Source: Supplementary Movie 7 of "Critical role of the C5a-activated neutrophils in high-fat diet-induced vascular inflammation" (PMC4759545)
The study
The authors feed mice a high-fat diet (1.25% cholesterol, 20% fat) or normal chow and use intravital microscopy of the femoral artery in living, anaesthetised, ventilated mice to study how diet affects leukocytes at the inner surface of a large artery.

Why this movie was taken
It belongs to a time series at 1, 2, 4 and 8 weeks of diet. This one is a wild-type male C57BL/6 mouse fed the high-fat diet for 8 weeks from 7 weeks of age; a separate movie of a chow-fed mouse is its control. Rhodamine 6G, a fluorescent dye injected into the femoral vein, is used to see leukocytes, which appear bright on a dark background. The left femoral artery is viewed at the level of the epigastric branch through a 20x water immersion objective. Single greyscale panel, with no clock or scale bar. The methods state 1 min recordings at 5 frames per second, but this file has 61 frames, so the real interval between frames is uncertain.

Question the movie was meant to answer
How do leukocytes behave at the surface of the femoral artery after 8 weeks on this diet, compared with normal chow?

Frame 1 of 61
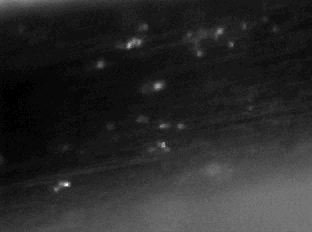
The inner surface of a healthy artery is a non-stick endothelium: fast, pulsatile flow shears leukocytes away, and the endothelial cells display few adhesion molecules. In other vessels and in atherosclerosis models, inflamed or cholesterol-loaded endothelium puts up P-selectin, which lets leukocytes tether and roll, then VCAM-1 and ICAM-1, which bind activated leukocyte integrins and stop them. This movie asks whether eight weeks of high-fat diet has pushed a wild-type femoral artery toward that state.

The artery runs obliquely across the field, its axis marked by faint parallel striations, probably wall fibres, with diffuse fluorescence from out-of-focus tissue along its lower flank. Roughly twenty rhodamine 6G-bright bodies, most likely leukocytes, already lie along this stretch, some single and others in small groups. Their compact outlines suggest they are moving slowly or not at all, since cells carried freely in arterial flow should smear into streaks. The dimmer, blurred ones probably sit at other depths on the curved wall.

One frame cannot separate rolling from firm arrest, or luminal cells from cells within or outside the wall. Rhodamine 6G loads mitochondria in any leukocyte subtype and also in platelets, so cell identity stays open, and a diet effect needs the chow control.

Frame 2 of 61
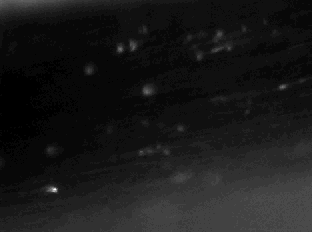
Leukocytes on this artery's surface now separate into two behaviours. Several single cells have moved about one cell diameter along the vessel axis, all the same way and by similar amounts, while many others, including most of the scattered cells of the upper cluster near the wall, hold their positions relative to one another. The whole field shifts slightly together, probably wall motion from pulse or breathing, so only movement beyond that counts.

The moving cells are most likely rolling: selectin bonds keep forming at the front and breaking at the rear, so flow pushes the cell slowly downstream. Those that stay put are probably held by integrins, although one interval cannot establish firm arrest or exclude cells within the wall. In the bright pair downstream of the upper cluster, one cell now sits clear of its neighbour, having moved about a diameter while the neighbour moved roughly half as far. New elongated bodies have also appeared farther upstream, probably faster cells or platelets blurred during exposure.

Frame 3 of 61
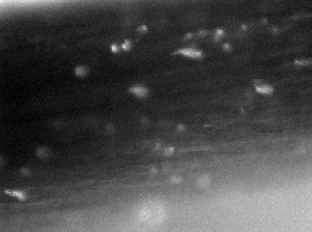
Leukocytes are moving along this artery at clearly different speeds, which fits bonds of differing strength and lifetime. Near the upper wall, about half a dozen cells keep their places, so tissue motion cannot explain the displacements elsewhere. A close pair downstream of them and several rounder, isolated cells advance roughly half to one diameter in the same direction, a second similar step that strengthens the case for rolling.

Elongated bodies appear farther along the same paths, plausibly the bright bodies of the last frame after jumps of several diameters; their stretched outlines are probably motion blur. These may be weakly tethered cells or small leukocyte-platelet aggregates skipping along the wall, but such large jumps make their identities uncertain. In both the upper cluster and the lower chain, a compact cell remains where elongated neighbours have gone, so some apparent groups included passing cells.

The whole image is brighter, background included, so this does not show greater dye uptake or more adhesion.

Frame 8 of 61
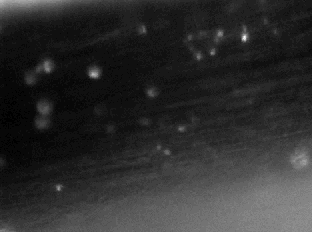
Leukocytes are now caught over several steps in three adhesive states: held, creeping and rolling. Well-separated cells over the dark part of the artery keep travelling downstream, one of them covering about three to four diameters at roughly one per frame, far too slow for free arterial blood flow. That sustained travel strengthens the case for rolling, with selectin bonds making and breaking quickly enough to let the cell advance but not escape.

Most of the small cells near the upper wall, and a few in the middle of the artery, have held their places throughout, which fits integrin-mediated arrest, though cells within the wall remain possible. One member of the upper group has crept downstream by only a diameter or so, perhaps rolling slowly on longer-lived bonds. Another, where the elongated body passed, has stayed put; it already lay there in the first frames, so the passing cell hid it without dislodging it. A bright newcomer now touches a held cell, perhaps a fresh tether.

Some elongated or doubled bodies may be one roller recorded at two successive positions, so earlier hints of aggregates weaken.

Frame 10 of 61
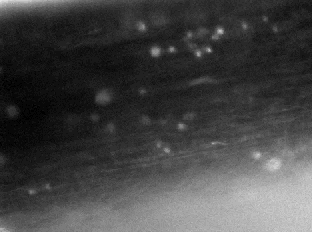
The held and rolling populations are separating further: rollers are being released downstream while the held cells stay put. Most scattered cells near the upper wall and the small mid-artery cells keep their places, as expected for long-lived, probably integrin-based bonds, though cells within the wall remain possible. The well-separated rollers over the dark part largely leave their tracks, with compact remnants near several old positions for one frame, then gone. These are more likely leftover signal from two positions sharing a frame than shed cell fragments.

Such a sudden clearance after one-diameter steps suggests that rollers skip as selectin bonds fail, perhaps during a pulse of flow, but uneven frame timing could mimic this. The newcomer touching a held cell has gone too, so that contact was brief, not arrest. An elongated body then passes the lower cells of the upper group and a bright round one lies farther downstream, probably the same leukocyte let go and travelling in long steps. One upper-group cell continues to creep about half a diameter. Near the upstream lower flank a compact body joins the large diffuse one, replenishing the rolling pool.

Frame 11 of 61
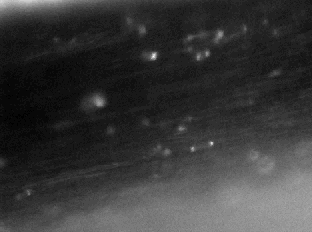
Leukocytes on the artery surface keep behaving very unequally under the same flow, which points to differences in how each is held. Most of the upper group and several small mid-artery cells keep their relative places as the wall shifts slightly beneath the image, so their probable integrin-based bonds outlast another step. The large roller over the dark part moves a little farther downstream, with a fainter lobe ahead that is probably a second position sharing the frame. On the lower flank, a large cell advances about half a diameter and closes on a smaller, slower neighbour, so cells only a diameter apart travel at different rates. The dimming of this pair accompanies a darker field and does not show dye loss.

Where an elongated body passed, two compact points joined by a faint line now lie along the flow. They may be one small leukocyte or platelet pausing between skips, although blended frames could create the same pattern. Two small points, near the upper cluster and mid-artery, are gone. Each lay where a roller had been a frame earlier, so they were probably leftover signal and not briefly held cells.

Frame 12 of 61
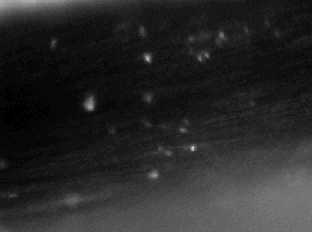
Rolling cells keep turning over while the held leukocytes stay, so probable selectin tethers fail within a step that integrin-type bonds survive. The upper cluster and most small mid-artery cells keep their spacing, shifting together with the wall. Their crosswise stretching, shared by the large roller, probably reflects wall motion during exposure, not spreading.

The large roller now occupies the place of its fainter forward lobe, supporting the idea that the lobe was a second position. The bright cell below the upper wall similarly creeps downstream by about half a diameter. Of the two linked points, only the downstream one remains: probably one small leukocyte or platelet that skipped forward and then paused, perhaps on a new bond.

The large-and-small pair on the lower flank has gone, so neither cell was firmly arrested there. Compact bodies now appear downstream along that flank and over the dark part; they could be fresh tethers or cells that skipped far, but their paths cannot be matched across this interval.

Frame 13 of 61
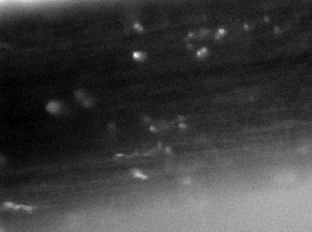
Leukocytes are still sorted by how firmly they are held: rollers advance by unequal steps while anchored cells only ride the wall's small shift. The upper cluster and the small mid-artery pair keep their spacing, which again favours durable, probably integrin-based bonds. Beyond that shift, the bright cell below the upper wall moves downstream by about a diameter, faster than its previous half-diameter creep, while the cell just above it goes roughly half as far. The lower-flank roller advances a diameter or more, its elongated outline probably blur.

The compact body that had paused near mid-artery is gone, and a thin line along its path ends in a bright point several diameters downstream. It is probably the same small leukocyte or platelet skipping on, so that pause was brief and not arrest.

In the dark part, a round cell now lies about three diameters ahead of the large roller's old place, with a dimmer double body behind. Which is the original roller cannot be settled; the other may be a newcomer. The brighter background does not indicate more adhesion.

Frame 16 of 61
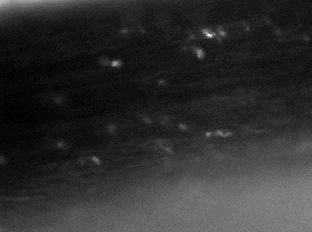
Rolling and capture are now both visible as changes in single cells' speed. In the upper cluster, a bright leukocyte that was absent when this interval began appears as a faint body, then shines against a held cell and stays there for the last two frames. No roller is seen approaching, so it probably came fast from the stream and was stopped within about one step, which would need bonds stronger than those of the rollers; a cell rising into focus is less likely but possible. Just below, the creeping upper-group cell has drawn up against a held neighbour and stopped for now.

The small leukocyte or platelet that skipped along a thin line near the lower flank travels about two more diameters, then slows almost to a stop, a longer halt than its earlier pauses but not yet proven arrest. The lower-flank roller does the opposite: it jumps several diameters, pauses briefly and is lost.

Over the dark part, the large leading cell slows to a creep, then disappears, probably released, while the dimmer one behind keeps advancing. The bright cell below the upper wall rolls about two diameters downstream; its upper companion moves less and slows. Most other upper-group and mid-artery cells hold, but one mid-artery newcomer creeps and then vanishes.

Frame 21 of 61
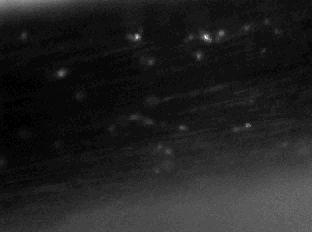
One leukocyte has now been caught while its neighbours go on rolling, so this wall can stop cells as well as slow them. The bright cell that appeared in the upper cluster stays through all five further frames, shifting by less than half a diameter beyond the wall's motion, as expected when integrin bonds take over from selectins. Those molecules are not labelled here.

Leukocytes also roll over and past anchored cells without dislodging them. The creeping upper-group cell had come to rest on a held neighbour; after this pause one of the two leaves in shortening steps while the other stays, so contact with a held cell slowed it without stopping it. Over the dark part, a bright leukocyte rolls about five diameters at roughly one per frame, while a dimmer one covers more ground, so adhesion strength probably differs between cells. A newcomer nearer mid-artery edges past a held cell at about half to one diameter per frame.

Along the lower flank, compact travellers jump away and elongated ones replace them, consistent with brief tethers. A bright body has arrived beside the small upper-wall cells downstream of the cluster, a possible capture. The other cluster cells and several mid-artery cells persist, strengthening the case for firm adhesion, though their position inside the lumen remains unproven.

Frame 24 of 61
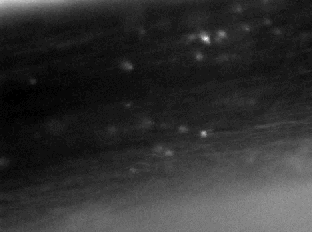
Tethering and release are both at work here: endothelial bonds slow passing leukocytes into rollers, but often fail before they are converted to arrest. In the dark mid-artery, a streak ended in a dim body that became a bright, compact cell at nearly the same place, probably a fast cell braked by fresh selectin-type bonds. It then rolled about two diameters and left only a small, dim remnant. Nearer the lower flank, a bright roller advances about four to five diameters in nearly equal steps toward a held cell, so its bonds probably form and break at a steady rate.

The body beside the small upper-wall cells, which I called a possible capture, moved about a diameter and disappeared, so it was a transient tether. Another roller below it barely moves in the last step, though arrest is unproven. The upper cluster and several mid-artery cells keep their places apart from shared wall motion, again favouring firmer adhesion.

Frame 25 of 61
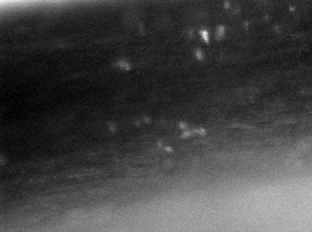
The bright roller near the lower flank now draws level with the held cell it was approaching, as its bonds keep failing and re-forming quickly enough for flow to carry it on. A rounded body lies beside that held cell, about two diameters downstream of the roller's last position and joined by a faint bridge to signal still there. This is most likely one leukocyte recorded at two positions, although a newcomer beside a paused roller would look alike. A stretched membrane tether, known from neutrophils rolling at high shear, is possible but not shown.

The held neighbour only rides the wall's shift. The upper cluster also keeps its spacing, its crosswise stretching again probably wall motion, so these firmer attachments survive. The roller below the upper wall extends about half a diameter downstream, so it is probably creeping rather than arrested. The dim mid-artery remnant has gone, as have two small bodies elsewhere, so weak contacts continue to turn over.

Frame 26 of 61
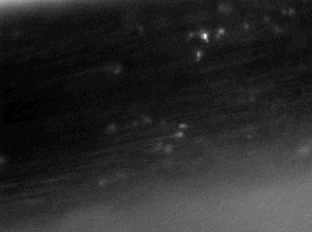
The bright lower-flank leukocyte keeps rolling past its held neighbour, its bonds still too short-lived to stop it. The upstream half of the bridged pair and the bridge have gone, leaving one compact body about a diameter downstream of the other half. This supports one cell recorded at two positions and makes a newcomer or a stretched tether less likely. Passing so close did not dislodge the held cell.

The roller below the upper wall moves downstream by up to a diameter, part of which is wall shift, so it is still slipping rather than arrested. The upper cluster keeps its spacing and one member looks more compact, which fits wall motion, not cell spreading, as the cause of its earlier crosswise stretching.

Small or diffuse bodies appear at upstream and downstream sites along the lower flank, and one beside a held cell near the upper wall. These are probably new tethers or cells in transit; one frame cannot show capture. The darker field is not a loss of adhesion.

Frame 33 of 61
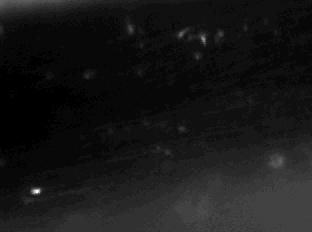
Rolling continues at several grades of adhesion, from slow rollers to tethers that fail within a few steps. The roller below the upper wall has moved about three diameters downstream, so it was never arrested. A dimmer cell follows it over the dark part, its steps shortening, perhaps as selectin bonds accumulate.

Near the lower flank, a compact bright cell does the reverse: it advances in lengthening steps, then is lost, probably because its bonds failed. The roller that passed the held cell has gone too. The bright cell now far downstream travels about a diameter per frame, but cannot be matched to either.

The large diffuse body on the upstream lower flank crept along before being lost, and a similar ring-like one now follows. These are probably rolling leukocytes out of focus on the curved wall, not larger cells.

A bright newcomer has rolled through the upper cluster and just past it. Most cluster and mid-artery cells keep their places, supporting firm adhesion; their dimming follows the darker field.

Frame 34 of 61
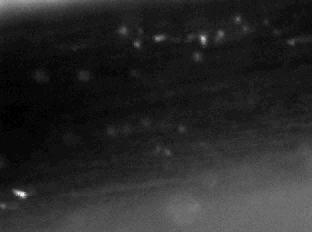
Leukocytes at the artery surface take very unequal steps over one shared interval, so their probable selectin bonds still differ in strength or lifetime. The upper cluster and mid-artery cells barely shift, so wall motion cannot explain the displacements elsewhere. The bright cell that rolled through the cluster pulls about two diameters clear, trailing a faint line toward its old position; this is probably motion blur, since a membrane tether cannot be resolved here. Three dimmer cells over the dark part creep only half to one diameter, while the bright lower-flank roller advances one to two, its longer outline probably blur.

The ring-like cell on the lower flank is gone from its place, so it was only transiently held. Upstream near the upper wall, a streak ends in a compact point, probably a fast cell braked by new bonds. Another body appears beside the small upper-wall cells, and a faint one downstream of the cluster looks brighter; either could be a new tether, but the brighter field makes the second uncertain.

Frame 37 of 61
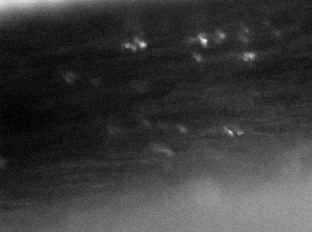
Leukocytes on this wall are being braked as often as released, so probable selectin bonds are accumulating in some contacts and failing in others. The roller that left the upper cluster advances over a diameter, then almost stops beside a cell that itself creeps, leaving the two in near contact. Slow neighbours can present extra ligands, but this may simply be a stickier patch of endothelium.

The streak upstream near the upper wall did mark a cell being slowed: its steps shorten from about two diameters to half of one or less. The apparent follower sits each time about where the leader was a frame earlier, so this is probably one leukocyte recorded twice, and the bright double body at the end too. Closer to the cluster, a dim body has appeared against a held cell and barely moves in the last step, possibly another capture. A new pair upstream near the lower flank also barely moves, an early tether; its brightening is probably focus.

A dark-part cell creeps steadily at about half a diameter per frame. The leading cell above it takes longer steps and vanishes. The bright lower-flank roller probably left the view. The upper cluster, with the bright cell caught there, and most mid-artery cells hold.

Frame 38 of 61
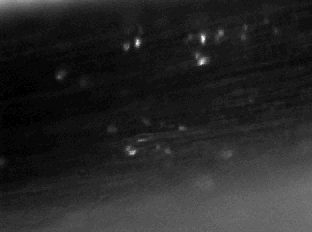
Several tethers let go together while anchored cells hold, so the probable selectin bonds that braked these leukocytes were still reversible. The bright double body upstream near the upper wall has left its place, and a bright body now touches the cell below the upper cluster. They are probably the same, released for a jump of about five diameters and then slowed there. That cell has hardly moved, and may help catch passers-by, but this could be an overlap in transit.

The upstream lower-flank pair I called an early tether has also gone, so its hold was brief. A bright double body much farther downstream lies roughly on its path, but the gap is too long to match them. A thin streak beside it probably marks a faster cell.

The two dark-part cells roll about a diameter each, and the near-touching pair only creeps. The elongated lower-flank body resolves into two small points at nearly the same place, so blur, not rolling, probably accounted for its length. The upper cluster and mid-artery cells stay anchored.

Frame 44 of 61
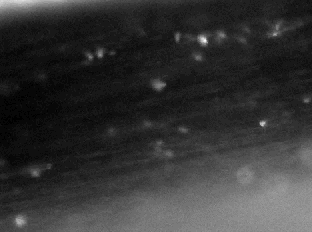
Selectin-type bonds are probably changing in number from step to step under these leukocytes, so rollers brake and speed up rather than travelling at one rate. In the near-touching pair below the upper wall, the leading cell slips ahead, opening a gap of about three diameters, then nearly stalls; the follower creeps, then accelerates and closes up. Both have come about four diameters, so their earlier contact was neither arrest nor stable pairing. The lower-flank double body does likewise, its steps shortening before two long jumps as its grip apparently loosens. The large ring-like cell creeps, slows briefly and speeds up again.

The bright body touching the cell below the upper cluster was gone one frame later, so it was passing, not captured; that cell stayed. Most upper-cluster and mid-artery cells also hold, consistent with integrin-type adhesion.

A new leukocyte over the dark part advances only about one diameter, while bright bodies appear upstream, perhaps fresh tethers that replenish the rolling pool.

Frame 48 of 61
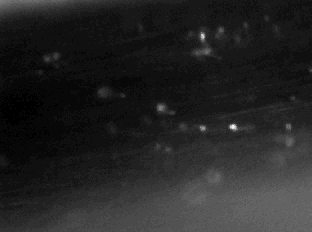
Several leukocytes are now rolling steadily, so their probable selectin bonds are forming and breaking in near balance rather than building to arrest. Near the lower flank, a compact bright cell covers about two diameters in each of its last two steps, after a brief pause. A second bright cell then appears behind it on the same track and moves a similar distance, so this strip of endothelium may carry more ligand, although flow alone could align them. The larger dark-part cell pauses in the same frame and then covers almost the same ground per step, so these two cells on separate tracks brake and release together; a shared change in flow fits that better than local bonds, although uneven frame timing could mimic it. A newcomer behind the dark-part cell advances more slowly, about one diameter. The small points trailing these two are probably old positions sharing the frame.

The pair below the upper wall moves on more than four diameters and remains close. On the lower flank, the ring-like cell creeps while a more diffuse one seems to pass it, again showing unequal grip.

Most held upper-cluster and mid-artery cells stay put, dimmed with the field. A newcomer now touches the held cell below the cluster, but earlier visitors there left.

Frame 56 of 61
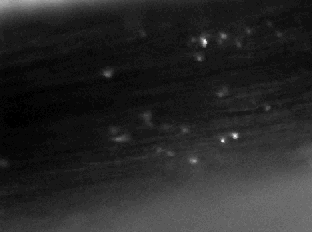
The rolling pool is almost entirely replaced while anchored leukocytes remain, so the wall keeps recruiting passing cells but converts none of those followed here to arrest. The newcomer touching the held cell below the upper cluster rolls past it and travels about ten diameters, mostly one or two per frame, while the held cell stays. Its selectin-type bonds probably kept turning over without triggering firm integrin binding.

The two bright lower-flank rollers are lost within three frames, so the steady rolling I described was brief. The ring-like cell creeps, then disappears, and the larger dark-part cell rolls out of view.

Farther upstream, two new bright cells converge with shortening steps; another nearby slows too. The upper roller lengthens its last step, so a shared lull in flow is less likely than locally accumulating bonds.

The upper cluster and mid-artery cells shift only with the wall, their persistence now spanning most of the recording, as expected for firm adhesion. The bright cell caught in the cluster earlier is among them, over forty frames after it arrived. The dim one just upstream, there for some twenty frames, creeps only a small fraction of a diameter, perhaps on the most durable rolling bonds or crawling.

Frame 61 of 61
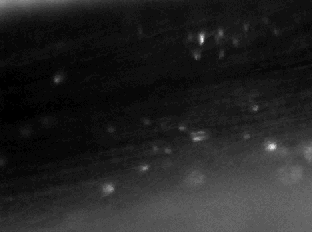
The artery surface ends the recording still capturing and releasing leukocytes. The two converging lower-flank cells roll into contact, then leave that place one frame later, so their bonds had not matured into arrest. A bright doublet pausing farther downstream for two frames could be the same pair, but the gap is too long to match.

Their upstream replacements arrive along the lower flank, bright or diffuse with depth, and a bright one slows into shortening steps. Below the upper cluster, a faint streak becomes a compact body that then advances about a diameter, probably a fast cell braked into rolling. Two established rollers each cover about five diameters unevenly, while a small mid-artery cell creeps only about one beyond wall shift. The paired streaks beside a held cell may be one roller doubled by crosswise wall motion.

Most upper-cluster and mid-artery cells persist, and so do the two that joined the upper group during the recording: the bright one in the cluster and the dim one upstream of it. Abundant, mostly reversible rolling alongside a small adherent set that can gain members suggests activated endothelium, but attributing this to diet needs the chow movie, and proving firm adhesion needs markers or integrin blockade.

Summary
An inflamed endothelium catches leukocytes in stages: selectins let them tether and roll, and activated integrins can then stop them. Labels are frames, because the true interval is uncertain. The paper's movies that were compared all have 60 or 61 frames, so the 1 min recordings were probably thinned to about one frame per second; at 5 frames per second, 61 frames would span only about 12 s.

Throughout, leukocytes on this artery fell into two groups. About ten small cells, in the upper cluster and mid-artery, kept their relative places from frame 1 to 61 and moved only with the wall, as expected for firm adhesion. Others rolled downstream, often one to two diameters per frame, far slower than arterial blood. They braked (frames 16, 24, 37), jumped or let go (frames 10, 38) and rolled past held cells without dislodging them (frames 21, 26). One bright leukocyte joined the upper cluster at frames 14 to 15 and was still there at 61, having moved only about a diameter; a dim one settled beside it upstream from frame 36 and crept about a diameter. By frame 56 the rollers had almost all been replaced, and new ones were still arriving at 61. Most tethers were therefore reversible. Selectins and integrins are inferred, since neither was labelled.

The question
After eight weeks on this diet, leukocytes interact abundantly with the femoral artery surface: many roll at unequal speeds, most detach, and a smaller set stays put and occasionally gains a cell. Rolling is clearest in frames 2–8, 16–21 and 44–56; persistence is clearest when frames 1, 11, 24, 37 and 61 are compared, and capture in frames 13–16.

The paper's chow-fed 8-week movie differs sharply: its artery surface is nearly empty, with one small doublet rolling in and lost after about six frames and one further body seen in a single frame, whereas roughly a dozen moving bodies occupy most frames here. The 4-week pair shows the same contrast. In the paper's neutrophil-depletion movie of a mouse on this diet few cells roll, while many do in its IgG control, so most rollers here are probably neutrophils.

The answer is therefore strong in direction but rests on one mouse per movie, and the depth of focus and background differ between them. Anaesthesia, surgery and illumination can also activate endothelium, although the chow mouse shared them. Speeds need the frame interval and a scale. Firm adhesion is likely: a study of mouse carotid arteries required 20 s without movement [PMC3264598], which these cells meet only if the movie was thinned. Those present from the start could lie within the wall.

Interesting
A passing leukocyte probably converted to arrest. The upper cluster holds only dim signal at that spot until frame 13, a faint body in 14 and a bright cell from 15 to the end, creeping less and less. No roller led up to it, so it may have stopped from near-free flow, or come into focus. Confidence is moderate to high that it is a new adherent cell; imaging in depth with and without β2 or α4 integrin blockade would test how it stopped.

The held cells often look smaller and dimmer than the rollers. They may be flattened or deeper leukocytes, wall-resident macrophages or adherent platelets, which would change the adhesion count. Size is uncertain because of focus. Labelling Ly6G, Ly6C, CD41 and endothelium with optical sectioning would identify and place them.

Rollers reuse similar paths and advance in uneven steps. Patches of adhesion molecules, pulsatile shear near the branch, or single tethers breaking could cause this; in neutrophils rolling on P-selectin at high shear, each broken tether gives a forward microjump [PMC4928115]. Reuse is moderately convincing; a pulse effect is a guess, since frame timing could mimic it. ECG-synchronised fast imaging with P-selectin and VCAM-1 labelling would separate these causes.

